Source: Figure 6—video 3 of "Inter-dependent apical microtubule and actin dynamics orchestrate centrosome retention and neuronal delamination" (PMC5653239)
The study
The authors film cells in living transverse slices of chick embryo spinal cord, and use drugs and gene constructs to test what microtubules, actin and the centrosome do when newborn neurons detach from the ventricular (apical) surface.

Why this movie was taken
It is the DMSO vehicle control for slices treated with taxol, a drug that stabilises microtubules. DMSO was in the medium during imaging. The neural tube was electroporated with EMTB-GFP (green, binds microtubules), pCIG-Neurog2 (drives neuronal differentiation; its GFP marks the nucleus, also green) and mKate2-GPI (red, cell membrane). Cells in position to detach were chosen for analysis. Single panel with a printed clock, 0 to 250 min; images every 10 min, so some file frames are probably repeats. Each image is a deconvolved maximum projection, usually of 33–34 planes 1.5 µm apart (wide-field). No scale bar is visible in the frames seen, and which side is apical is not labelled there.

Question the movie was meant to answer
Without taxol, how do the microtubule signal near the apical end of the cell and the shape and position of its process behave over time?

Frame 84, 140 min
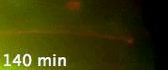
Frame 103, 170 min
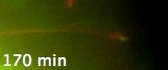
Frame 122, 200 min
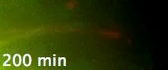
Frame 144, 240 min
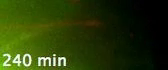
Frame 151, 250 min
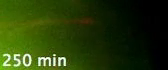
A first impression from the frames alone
EMTB-GFP condenses at the future break site, then disappears as the gap opens. Seen: pale flecks in the distal process at 150 min become one compact focus at 160-170 min. The focus dims at 180 min and is at most a trace at 190 min, when a dark gap is first discernible. The small distal point lies beyond it, so it sits at the neck or on the retained side. Established: in this tissue actin-myosin constriction sheds the apical tip, and the centrosome is released from the cilium. Inference: microtubules may be gathered or compacted by constriction, or around a freed centrosome, and then disassemble or move as the link breaks. Focus change and overlap in a projection remain possible, and this is one cell.

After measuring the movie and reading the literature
Microtubules bunch, then fade where neuron tip detaches
In this one control cell a microtubule marker gathers into a bright spot just behind the tip that the newborn neuron sheds, and the spot is lost about the time of the break, which is the behaviour the source paper already shows for this same cell and plots for twelve control cells.

A newborn neuron in the chick spinal cord leaves the ventricle by cutting off its own apical tip. The first reader saw the microtubule marker EMTB-GFP gather just behind that tip and vanish as the gap opened. In this one cell that is there, and it is what the paper says the video shows. What cannot be tested here comes first: no z-stacks, no actin or centrosome marker in this cell, ten-minute sampling. Constriction, centrosome clustering and disassembly are therefore not seen in it.

The 155 frames are 26 images. Corrected green at the process end is 4-12 grey levels to 140 min, then 17, 34, 27 and 22 at 150-180 min and 4 at 190, with noise of 1-2. The 160-170 min focus survives every crosstalk allowance tried; the 150 min rise does not survive the strongest. It lies basal of the red tip. A red particle is separate beyond it by 180-190 min and stays put while the process withdraws. Mean green is flat across the loss.

Three of three other abscising cells show rise and later loss. The timing is looser than the title says. In the two with a membrane label, the focus is still present about 20 min or more after a gap is visible. So loss follows separation with variable delay.

The inhibitor movies, one cell each, do not detach. They also do not fit a simple story: green rises under ML-7 and stays up, and rises late under taxol. Only the failure to lose label with detachment is seen. The paper's claim that both drugs stop the accumulation rests on group means of 16 and 12 cells, not on these two.

The best explanation is the sub-apical microtubule ring condensed with the actin cable, lost from the retained tip after scission, about 85%. The support is mostly the paper's: actin and EMTB together in 12 cells and a tunnel in STED in 4. A cluster around the freed centrosome is less likely, since Fig. 8B and the model put the condensation distal to the retained centrosome.

The paper reports it directly. Fig. 6B' prints this cell with the focus marked as the abscission site and gone at 3 h 30; Fig. 6B'' plots 12 control cells; the text cites this video. Fig. 4C shows the same. Two later papers opened add nothing. What remains is finer timing in one cell.

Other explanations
1. Microtubules around a freed centrosome as the main identity of the focus (about 10%). For: the centrosome moves basally at this stage. Against: Fig. 8B and Fig. 10 put the EMTB condensation distal to the retained centrosome. In this movie: untested, no centrosome marker.
2. Drift out of focus (about 3%). For: single projection, z-stacks unavailable, other green streaks pass at 90-130 min. Against: projection is about 50 um deep, red process end and particle stay visible when green goes, and loss recurs in 3 of 3 other abscising cells.
3. Unrelated overlying green object (about 2%). For: projection. Against: it lies on the process and moves with it from 150 to 180 min; Fig. 6B' marks it as the abscission site.
4. Crosstalk or compression (under 2% for the 160-170 min focus). It may explain tip green before 150 min and part of the 150 min signal; at 160-170 min the focus survives every allowance tried.
5. Bleaching (under 1%): mean green is flat across the loss.

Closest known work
PMC5653239 (source paper, opened): same cell, focus and sequence, quantified in 12 control cells; left as new: only 10-min rather than 30-min steps in one cell.
PMC7252506 (opened, passages): same tissue and apical abscission, cilium rebuilding and EB3 comets; passages returned describe no EMTB focus at the break.
PMC7892903 (opened, passages): review citing the source paper; no new data on this point.
Das and Storey 2014 (not opened, search did not return it): known only through the source paper's remark that actin shows a very similar enrichment then loss.
PMC8995095, PMC5945229: search hits only, not opened.

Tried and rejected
Counting 32 frames as independent: they are five images. Bleaching, clipping and crosstalk as the cause of the 160-170 min focus: rejected. My first version said the inhibitor movies simply lack the sequence; measured in their green panels both show a rise, so that statement is narrowed. The taxol panel peak jumps between objects at several early images, so its early values are only approximate. The first automatic tracker left the cell in Fig 4-video 3 after 165 and mis-segmented Fig 6-video 1; both were re-measured in magnified or single-channel panels and viewed. In Fig 4-video 3 values after frame 168 belong to the ventricular surface and are not used. Green on the shed particle in the water control cannot be separated from crosstalk.

